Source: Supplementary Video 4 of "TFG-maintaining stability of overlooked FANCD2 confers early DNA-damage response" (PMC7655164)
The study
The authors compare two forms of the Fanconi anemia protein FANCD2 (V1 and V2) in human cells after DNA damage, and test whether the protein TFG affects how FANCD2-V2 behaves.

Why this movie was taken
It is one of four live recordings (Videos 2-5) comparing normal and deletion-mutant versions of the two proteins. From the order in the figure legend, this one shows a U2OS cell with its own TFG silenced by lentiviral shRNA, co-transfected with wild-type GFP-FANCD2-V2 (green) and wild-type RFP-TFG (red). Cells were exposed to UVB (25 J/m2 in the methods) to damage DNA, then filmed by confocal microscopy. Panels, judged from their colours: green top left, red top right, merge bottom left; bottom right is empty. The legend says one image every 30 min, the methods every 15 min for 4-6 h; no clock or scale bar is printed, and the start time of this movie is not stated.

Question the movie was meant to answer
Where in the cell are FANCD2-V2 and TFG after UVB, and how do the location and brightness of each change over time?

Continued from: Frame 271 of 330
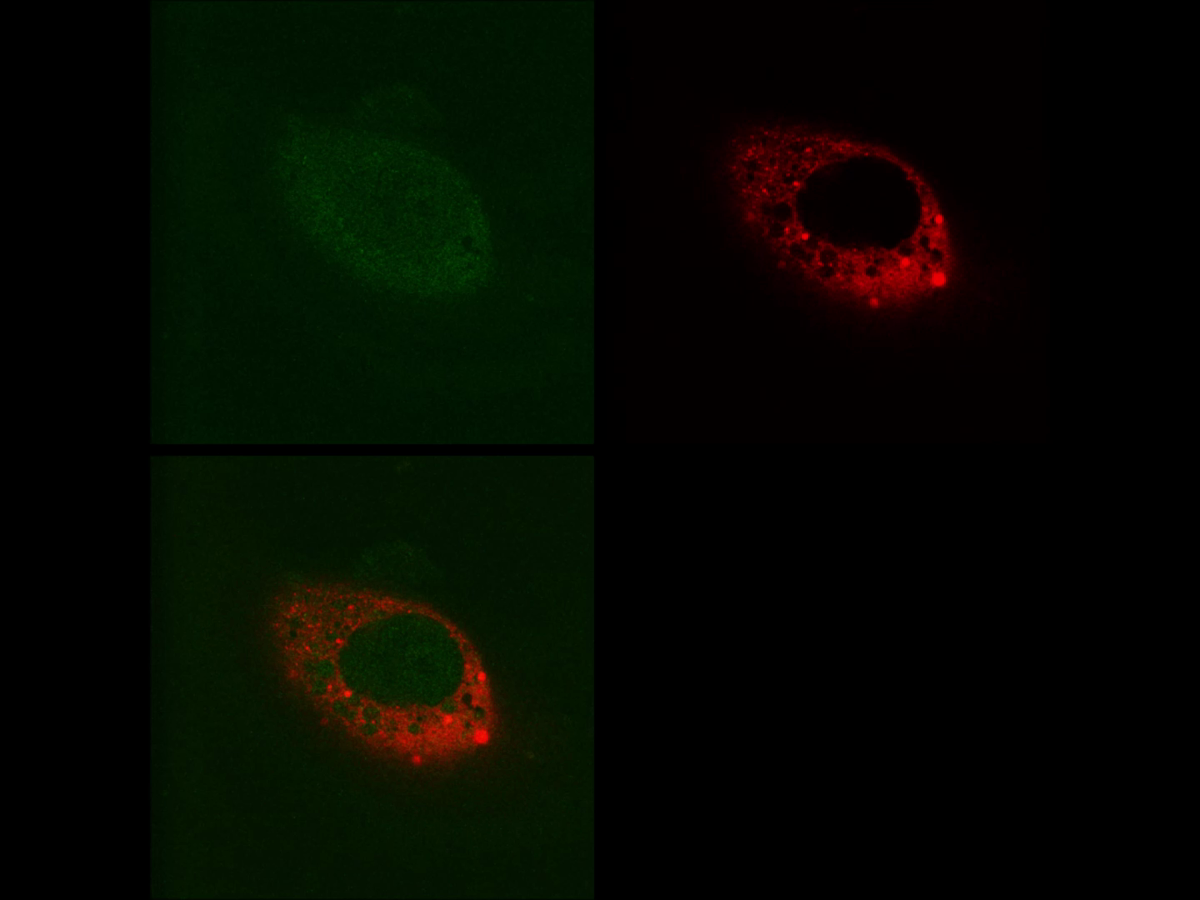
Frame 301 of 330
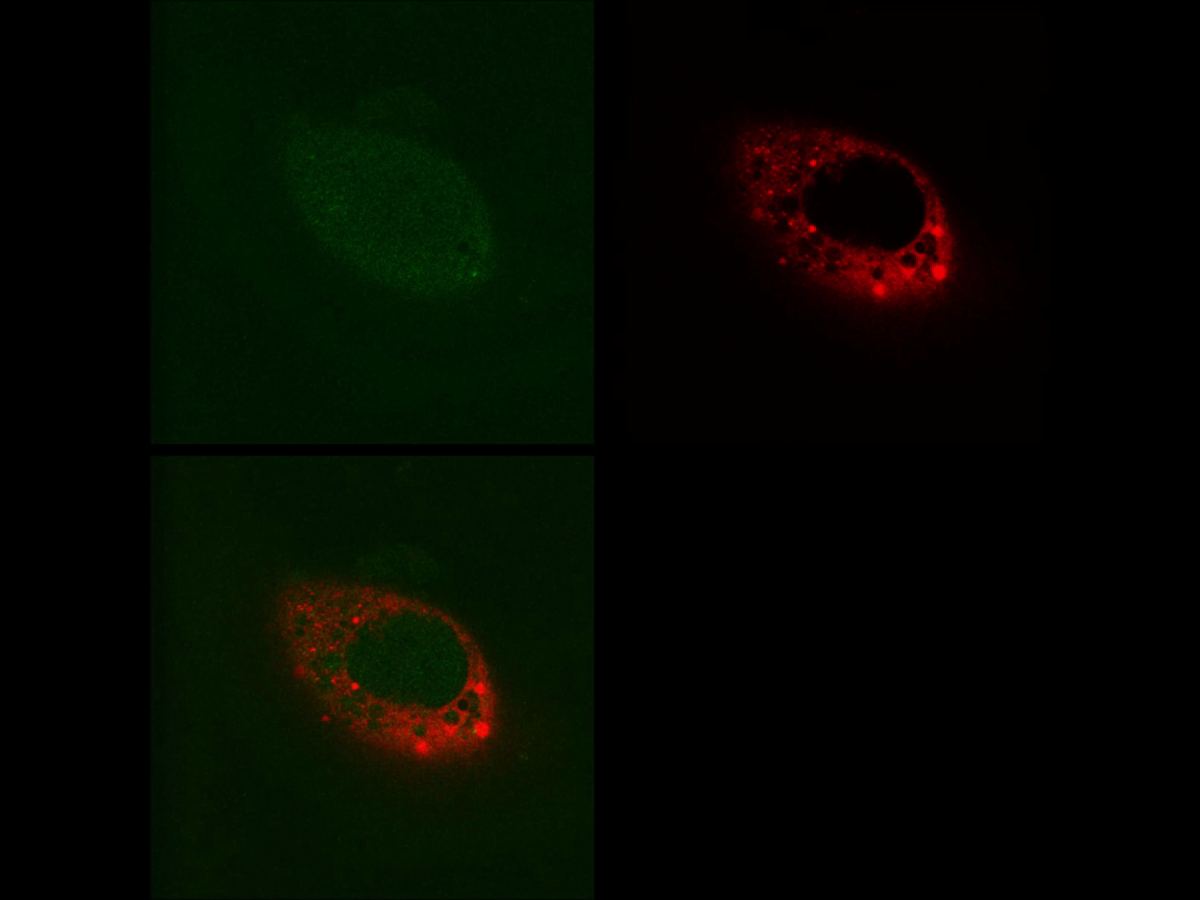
TFG stays concentrated in a few large bodies instead of dispersing. The dominant body at the TFG-rich cell edge persists, and a smaller one along the same margin becomes larger and brighter. That fits continued recruitment or coalescence, though movement into the section could look similar. On the other side of the nucleus, granular TFG hardly dims but breaks into more separate puncta, with one brighter body now beside the nuclear margin.

FANCD2-V2 remains faint and is now almost even across nucleus and cytoplasm, without nuclear gain or repair foci; the two pools meet because the cytoplasm keeps fading while the nucleus changes little. One small, distinct FANCD2-V2 speck appears beside the dominant TFG body, just inside the cell edge, but the other large body has no clear counterpart, so this is not general co-assembly.

TFG-excluding compartments at the TFG-rich end become more distinct and rounder, possibly swelling or entering the section. The cell outline hardly moves at either end, so retraction has paused. TFG-containing cytoplasm overlaps the nearby nuclear margin, probably through a shallow nuclear fold rather than import.

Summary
In other work, nuclear FANCD2 supports repair of damaged or stalled replication sites, while TFG self-assembles in the cytoplasm and organizes ER export. In this U2OS cell, GFP-FANCD2-V2 starts mainly cytoplasmic with a nuclear pool about a third as bright, and RFP-TFG is granular and confined to the cytoplasm (frame 1). Cytoplasmic FANCD2-V2 is already a fifth dimmer at frame 31 and then loses roughly a sixth per image, about 84% in all. The nuclear pool loses about half, so the two differ moderately at frame 211 and are almost equal by frame 301. The nucleus never brightens or forms repair foci. Diffuse TFG rises slightly at frame 31, then declines slowly, by about 43% from frame 1 to 301. Meanwhile TFG gathers into rounded bodies (frame 151); small bodies become numerous at frame 211, and a few large ones dominate by frame 301. The cell profile draws in by about a third from frame 1 to 301, mostly along its length, probably through retraction or rounding, with some change of optical section. The movie holds 11 images, one per 30 frames, so it spans 5 h at 30-min sampling, which fits the stated 4-6 h, or 2.5 h at 15 min.

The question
The movie answers this partly. It shows location and trend clearly for one cell: FANCD2-V2 is mostly cytoplasmic at first, then dims towards an even, faint distribution (frames 1, 61, 151, 211, 301). TFG stays cytoplasmic, outlasts FANCD2-V2, and concentrates into bodies (frames 151-301). Overlap is broad early, but FANCD2-V2 appears only as occasional specks on or beside single TFG bodies, so lasting general co-assembly is not supported; binding cannot be judged. The near-constant fractional loss fits bleaching or steady turnover. GFP also fades in all the paper's other videos, and RFP bodies are seen in the others with cytoplasmic RFP (Videos 2, 3 and 5), so neither change is specific to this cell. In Video 3 the nucleus stays brighter than the cytoplasm in GFP, unlike here. The changes cannot be assigned to UVB or TFG without unirradiated, bleaching and TFG-depleted controls.

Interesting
1. TFG gathers into fewer, larger bodies (frames 151-301). Overexpressed TFG forms growing, fusing condensates in other cells [PMC12009431], so damage may not be needed; clustered ER exit sites, aggregates or lysosomes remain possible. I am confident that they form in the imaged section, but unsure of their identity. SEC31 and LAMP1 co-labelling, FRAP, z-stacks, and RFP-only and unirradiated controls would help.

2. Some round compartments beside the nucleus exclude TFG but carry FANCD2-V2 signal above the cytoplasm. One holds its level to frame 211 while the cytoplasm fades, then drops to the cytoplasmic level by frame 271. They could be vacuoles or lipid droplets, with the signal reflecting retained protein, autofluorescence or out-of-focus light. I am confident that TFG is excluded, but unsure that FANCD2 is inside. Membrane and lipid dyes, a GFP-negative cell and immunostaining could tell.

3. The cell retracts as TFG concentrates, with pauses near frames 211 and 301. UVB stress, early death or phototoxicity could drive this; coincidence does not show that TFG bodies cause it. I am moderately sure of retraction. Unirradiated and low-light controls, z-stacks, and adhesion and caspase reporters could test it.

